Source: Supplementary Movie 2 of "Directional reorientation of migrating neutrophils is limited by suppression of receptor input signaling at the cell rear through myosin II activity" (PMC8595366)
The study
The authors confine neutrophil-like HL60 cells in straight microfluidic channels (6 µm wide, 3 µm high), where they migrate in a serum gradient. They use light to switch on a receptor at a chosen spot in a cell and follow signaling and movement.

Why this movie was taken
It is a representative center-stimulation test of how a cell handles the light input. The cell, with no drug treatment described, expresses parapinopsin (a light-sensitive Gαi-coupled receptor) and a red/far-red Cdc42 FRET sensor. It migrates unstimulated for 60 s, then gets 5 pulses of 407 nm light at its centroid, one every 3 s, marked by a magenta circle. Left: registered sensor fluorescence, grey scale. Right: computed Cdc42 activity (FRET ratio) within the cell mask; color bar from 0.94 (blue, low) to 1.16 (yellow, high). Images every 3 s; printed clock from -60 to 117 s, with stimulation starting at about 0 s. Scale bar 25 µm.

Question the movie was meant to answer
Does Cdc42 activity in the cell change with light pulses at its center, and if so when, where and for how long?

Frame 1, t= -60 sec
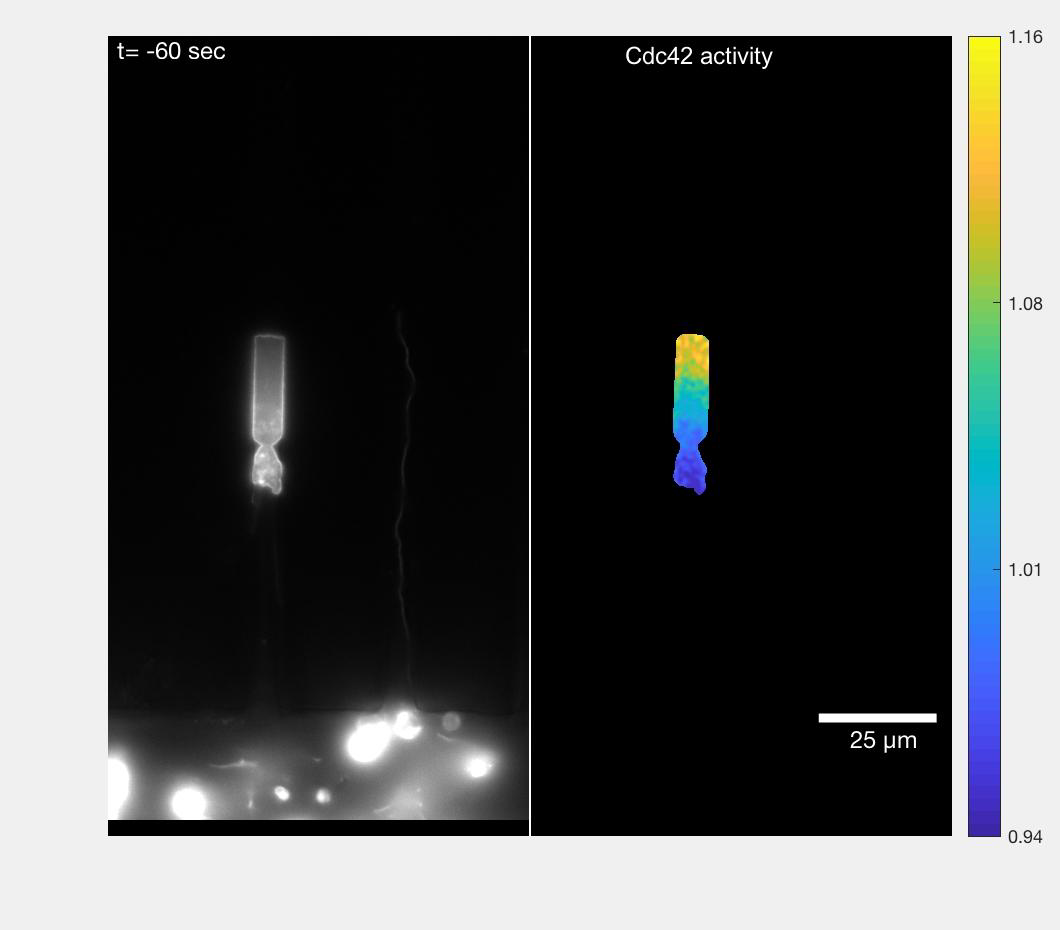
This neutrophil-like HL60 cell is already strongly polarized before any light pulse, with Cdc42 activity graded from front to rear. It plugs its channel, about 34 µm long, with a blunt leading face pointing away from the loading chamber, where other cells sit, and a narrow neck leading to a crumpled rear, probably the uropod. The FRET ratio is about 1.12 at the front, intermediate through the body and below 1.0 in the rear. The rear is bright in raw fluorescence yet lowest in ratio, so the gradient does not simply follow the amount of sensor; folded membrane probably concentrates it there.

In migrating neutrophils, active, GTP-bound Cdc42 helps organize actin assembly and steering at the front, while RhoA and myosin II contract the back. Chemoattractant receptors feed this system through Gαi, whose activation frees Gβγ to act on Cdc42 regulators. Parapinopsin puts that input under optical control. Pulses at the centroid, between the high and low zones, will test whether Cdc42 responds where the receptor is activated, or elsewhere according to the existing polarity.

Faint strands behind the cell, and a longer one in the neighbouring channel, are probably membrane tethers left by migration. Speed cannot be judged from one frame.

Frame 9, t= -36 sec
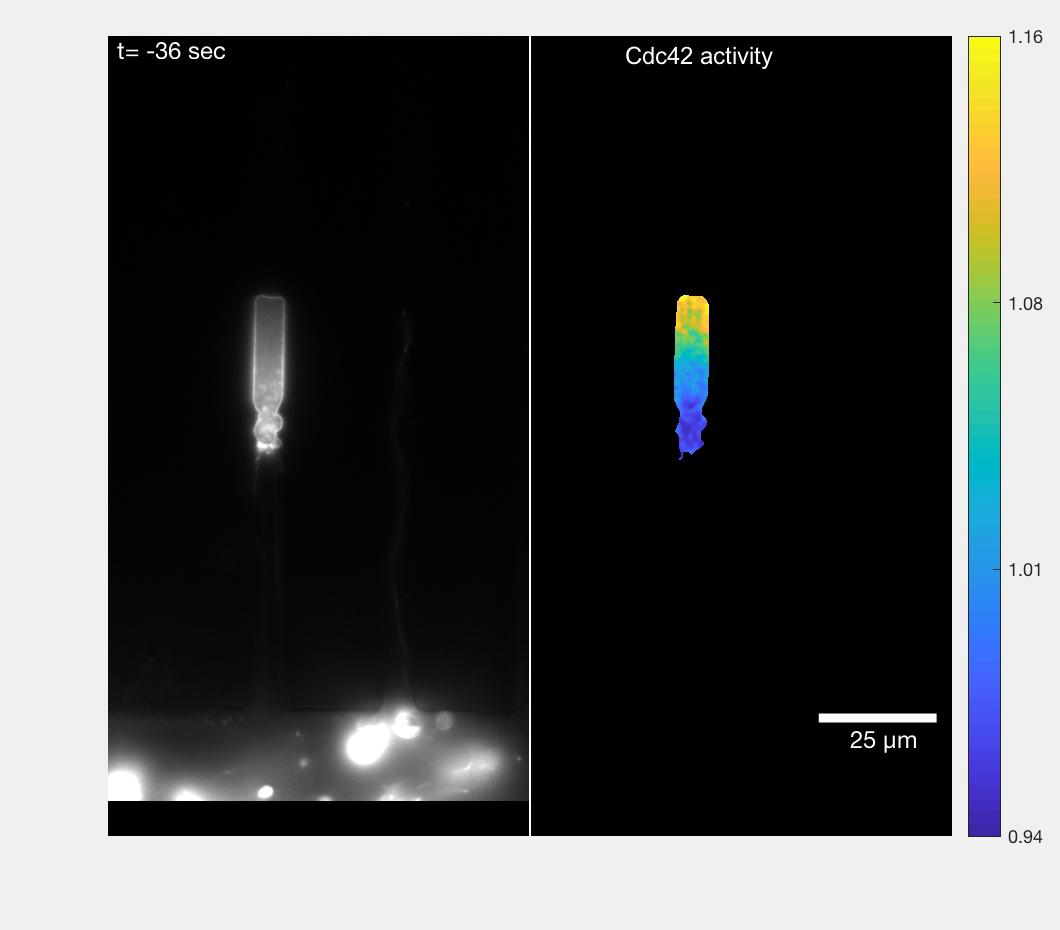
The cell is crawling steadily up its channel, and its Cdc42 gradient travels with it, which sets the baseline for the coming pulses. Front and rear each advance about 8 µm in 24 s, roughly 0.35 µm/s or 20 µm/min, so the cell stays about 34 µm long: retraction at the back is keeping pace with protrusion at the front. The ratio remains highest, about 1.12-1.14, just behind the leading face and below 1.0 in the rear. Because the cell has moved about a quarter of its length, this pattern belongs to the cell, not to a place in the channel. Local patches vary between images, without a sustained change.

The rear is remodelled as it is pulled in: the neck widens and the crumpled tail becomes a shorter cluster of rounded lobes with bright tips. Probably RhoA-myosin II contraction is squeezing and folding surplus membrane there. Faint strands stay behind along the vacated channel, supporting the idea of membrane remnants left by migration.

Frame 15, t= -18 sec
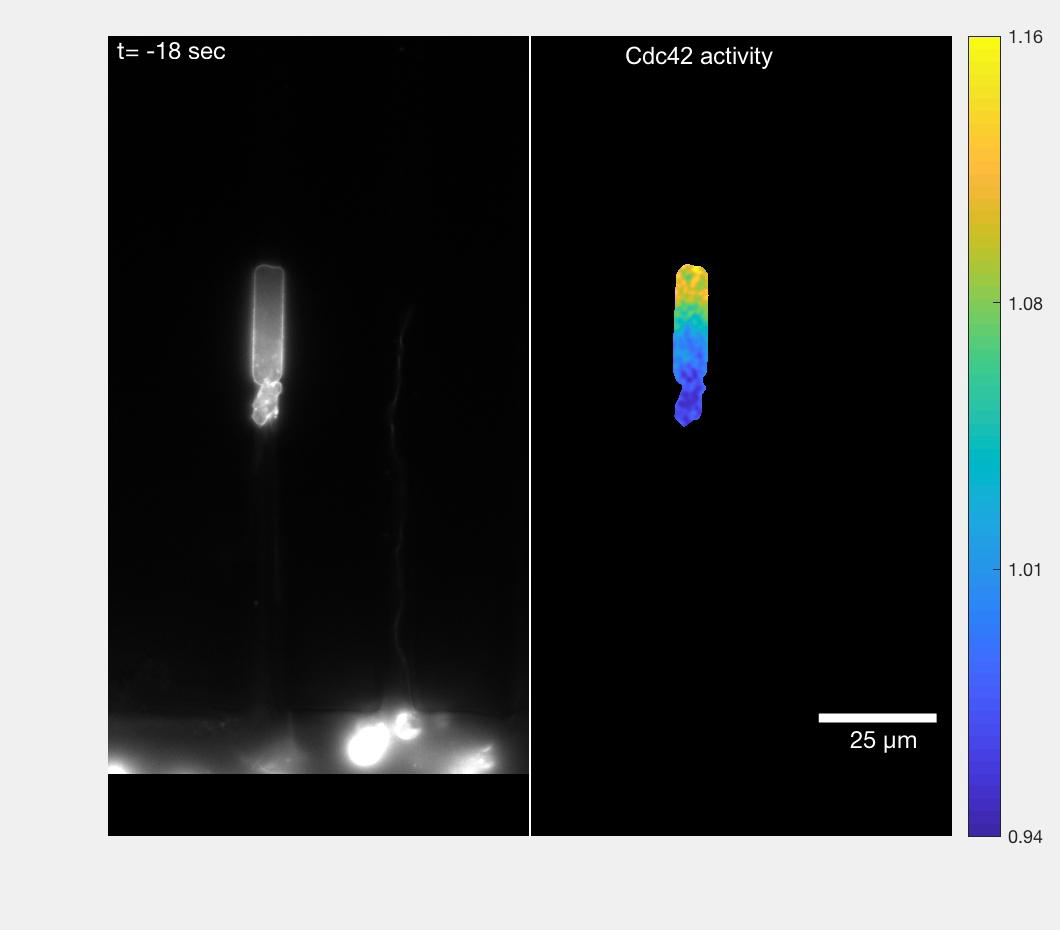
The cell keeps its pace and Cdc42 polarity as it nears the first pulse. Front and rear each advance about 6.5 µm in 18 s, again about 0.36 µm/s, so its length holds near 34 µm. The high-activity zone stays confined to about the front 10 µm. The mid-cell, where light will land, sits just behind the steep drop, near 1.01, leaving room for a rise to show. The leading face alternates between flat and slightly peaked, and its ratio flickers in patches, probably from local bursts of actin assembly and sensor noise.

The rear draws out a short trailing filament that soon disappears from view, and its lobes become a narrower, tilted tail. This fits adhesion or membrane drag releasing piecemeal as the rear contracts, though these frames show neither force nor myosin. The neighbouring channel's strand sways along its length while meeting bright cells at the channel mouth, so it is a flexible thread, not a residue stuck to the wall.

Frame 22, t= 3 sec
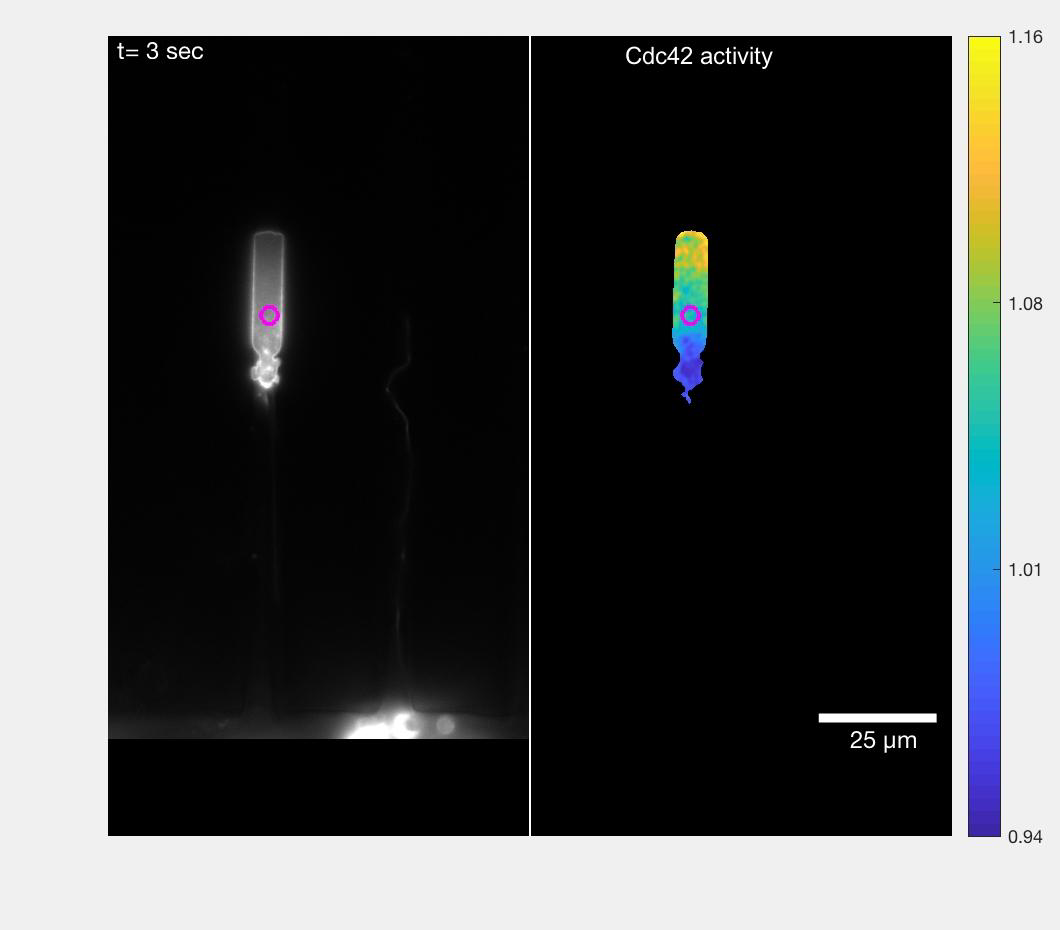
Cdc42 activity is climbing in the cell's middle as the first light pulse is marked, but the start of the climb precedes the mark. Around the centroid the ratio held near 1.00 until -6 s, then read about 1.01 at -3 s, 1.025 at 0 s and 1.04 at 3 s, in steps several times larger than the flicker there before. The rise is centred near the stimulated spot and reaches roughly 7 µm to either side, while the rear stays near 0.96. Either the polarity circuit had begun to wander by itself or some light arrived before its mark, so a light response cannot yet be separated from this drift.

A light response this fast would suit signaling without new gene expression: parapinopsin probably activates Gi, freeing Gβγ to recruit or activate Cdc42 exchange factors. In related cells the Cdc42 response needed both the light and the opsin's retinal cofactor (PMC8595684), so a direct effect of the pulses on this sensor is unlikely. The front is patchier and perhaps slightly lower, but within its usual flicker.

Movement has not changed: the front advances about 7 µm in 21 s, near 0.35 µm/s, while the lobed rear draws out another short filament.

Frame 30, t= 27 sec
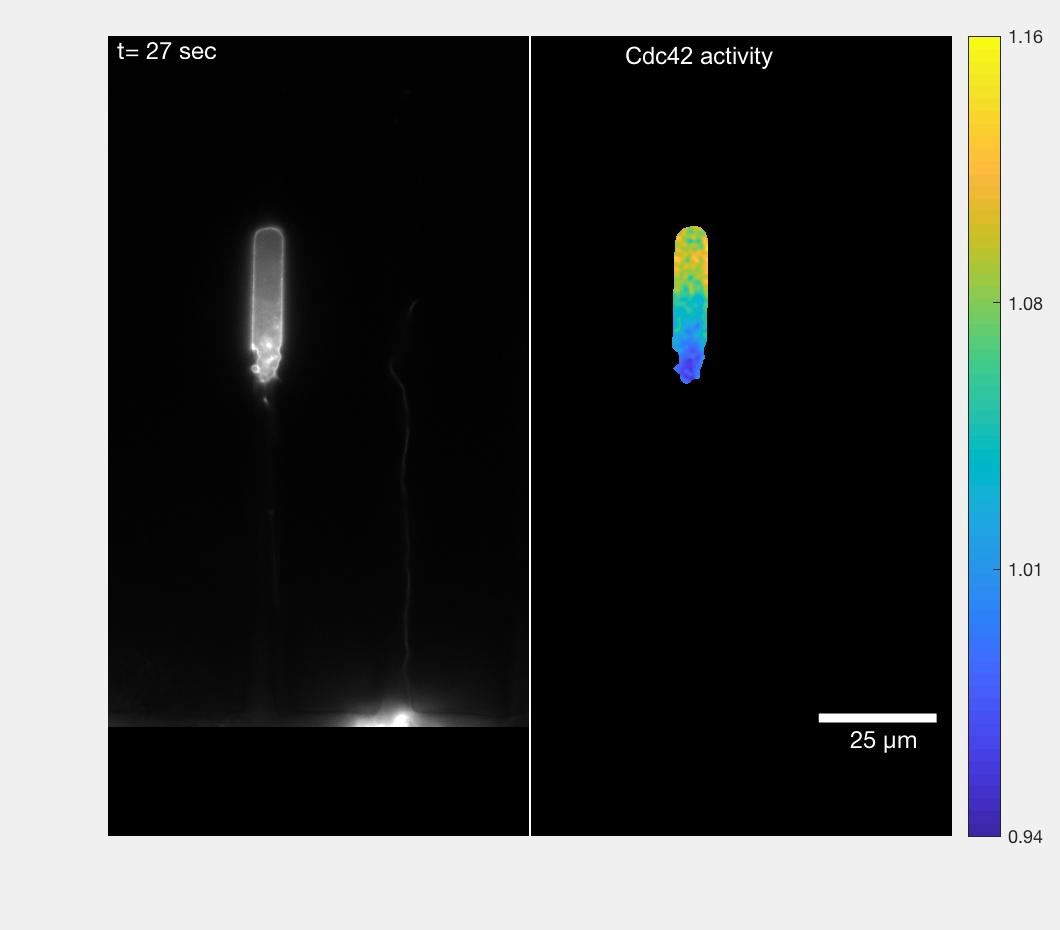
The cell has turned the five light pulses into a strong, brief pulse of Cdc42 activity, and it has stopped crawling. The rise steepens from 3 to 9 s and peaks at 12-15 s, when the ratio is about 1.09-1.12 from the front to past the stimulated centroid. Compared with -6 s, the gain is largest at the spot, about 0.1, and falls to half roughly 7-9 µm away both toward the front and toward the rear; the leading few µm and the tail gain almost nothing. The signal therefore spreads about evenly from the lit spot, and the low tail may simply lie too far away, without needing to be refractory. Activity subsides from 18 s, and at 27 s the mid-body is near 1.04, about halfway back. Decay once light stops suits receptor shutoff and Cdc42 GTP hydrolysis, and argues against lasting photodamage to the sensor.

The front advances only about 1 µm in 24 s, against roughly 8 µm before, stopping within about 6-9 s of the first marked pulse. Its face rounds and the extreme tip falls from about 1.12 to 1.09, leaving the Cdc42 peak a few µm behind. Mid-cell signaling may be drawing activators or actin assembly away from the tip, though the light itself cannot be excluded without a control. The rear halts too, so length holds near 33 µm, while its lobes bunch up against the body.

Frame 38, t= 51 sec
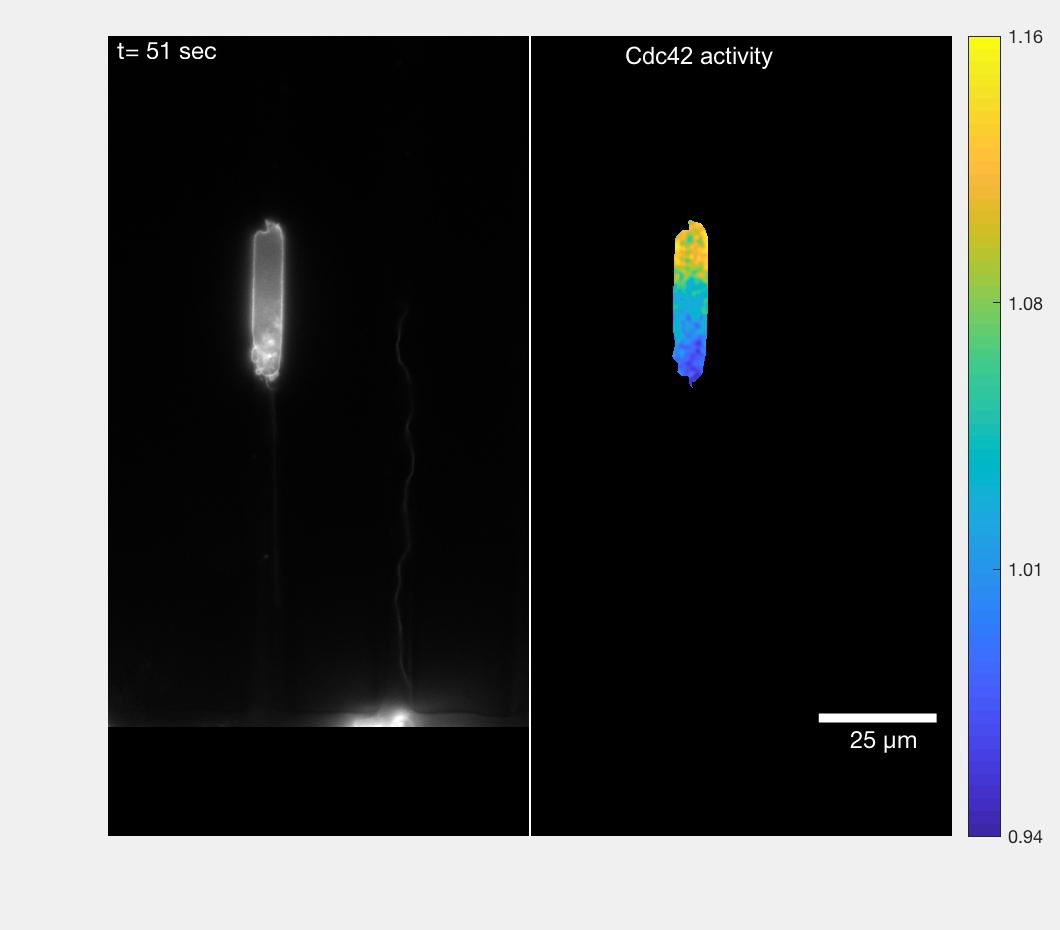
The cell slips backward before creeping forward again, while its Cdc42 gradient re-forms. From 27 to 36 s the whole cell retreats about 1 µm, and its smooth front crumples into a thick, bright rim of folded membrane, leaving fine strands ahead of it in the channel. These are features its rear showed while crawling, so the front is probably retracting and letting go of the walls. This is not a reversal of polarity: Cdc42 activity stays highest at the front and lowest at the rear.

The leading edge returns to about 1.12 at 36 s, though it then flickers between 1.10 and 1.12. The stimulated mid-body settles near 1.02-1.03, a little above its 1.00 baseline, so the central response was transient. In related cells longer wavelengths, including those used to image this sensor, switch parapinopsin off (PMC8595684), so imaging itself probably helped end the signal.

From about 39 s the front gains 1.5-2 µm, through a projection on one side of the face with a notch beside it. High Cdc42 activity alone does not ensure advance. At the rear, the narrow tail fills out to a smooth, rounded end nearly as wide as the channel, so the cell body has probably pushed back into it as the front withdrew.

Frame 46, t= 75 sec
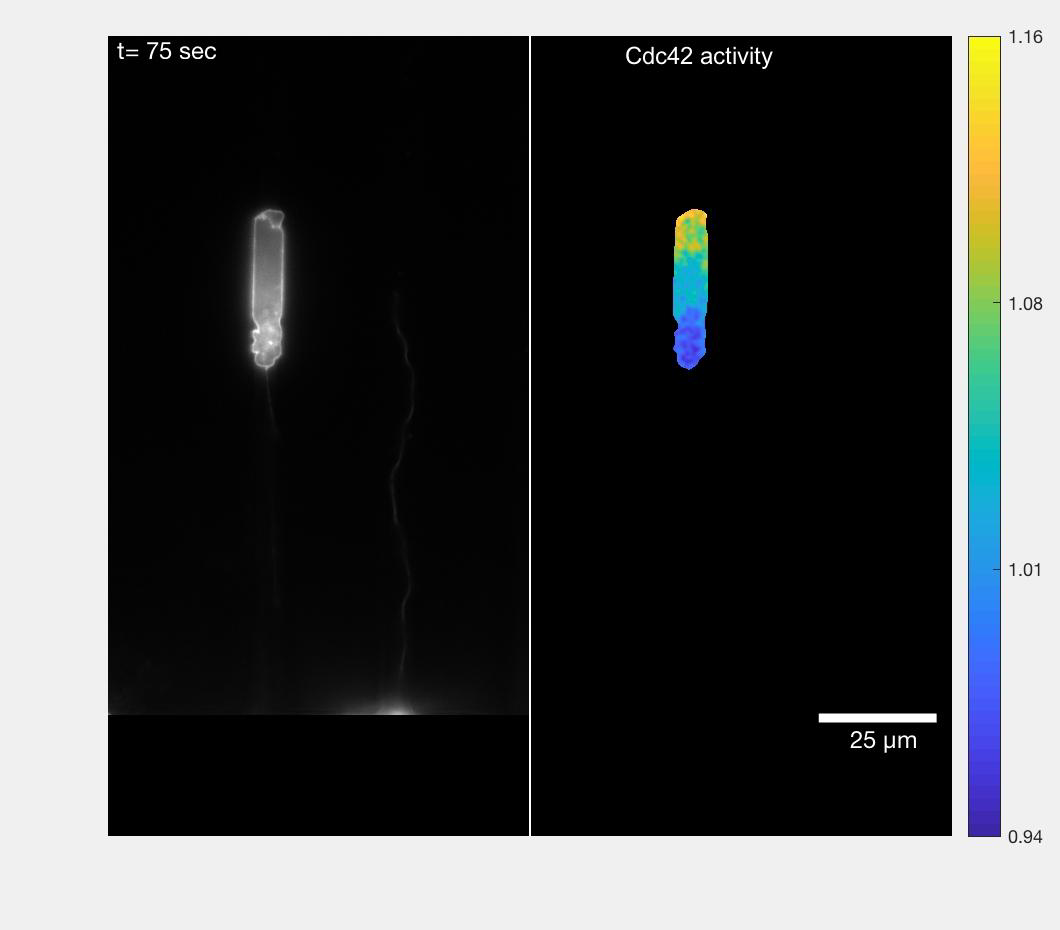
The cell is starting to crawl again, in bursts and by ballooning out its front. The leading face and rear each gain about 2.5 µm in 24 s, so the cell moves as a unit at about 34 µm long. It moves mainly around 54-57 s and again after 69 s, when it reaches about 0.2 µm/s, with a near pause between; steady crawling before light was 0.36.

The new front is made of rounded lobes. A lobe fills the notch by 57 s with a bright, curved membrane fold behind it. After the face has folded up again, a pale, round bulge about 3 µm wide appears between 69 and 72 s and widens across one side by 75 s, leaving the old bright rim at its base. Such sudden swelling ahead of the former edge resembles a pressure-driven bleb, which in other confined cells separates from the cortex and leaves it behind as a scar (PMC5051935); without an actin marker this remains a guess. If so, contraction is pushing the front forward where actin assembly had stopped.

Cdc42 activity still marks this end, near 1.12 at the tip, within roughly the front 9-12 µm. Its extent flickers between images without a clear trend, so the restart is not explained by a sharper Cdc42 zone. The rear regains a lobed waist and stays below 1.0, and a straight trailing strand replaces the curled tail tip, probably pulled taut as the cell departs.

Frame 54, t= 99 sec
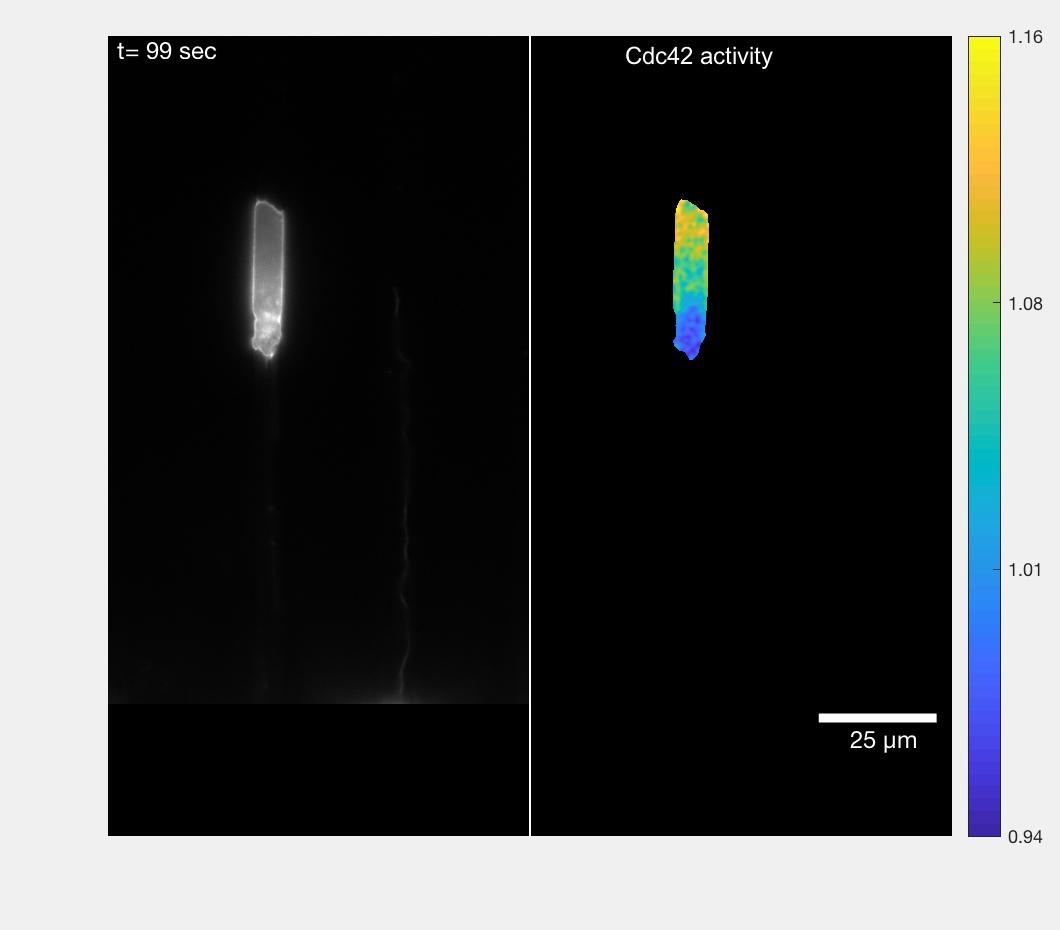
The cell's recovery falters: it creeps forward, then stops as Cdc42 activity spreads back from the front. Front and rear each gain about 2 µm in 24 s, almost all before about 90 s at near 0.15 µm/s, so the restart noted at 75 s has not become steady crawling.

Part of that advance is another rounded lobe. By 84 s it swells at the corner opposite the previous bulge, leaving the former edge behind as a bright line that fades by 96 s. This bleb-like step leaves the leading face slanted, with that corner ahead.

With no new light pulses, the ratio in the mid-body climbs from about 1.03 to a patchy 1.05-1.07 by 96-99 s, mostly after 87 s, while the rear stays below 1.0. This is milder and slower than the light response. It probably reflects spontaneous wandering of the polarity circuit or renewed input from serum: another cell of this study also raised its mid-body activity and slowed before it received any light. Bleaching is an unlikely cause, because with this sensor it lowers the ratio (PMC10150694). The stall again accompanies a less focused Cdc42 zone, but only as a correlation.

The rear first compacts, then draws out a short, pointed tip after 90 s, while the trailing strand detaches or fades from view.

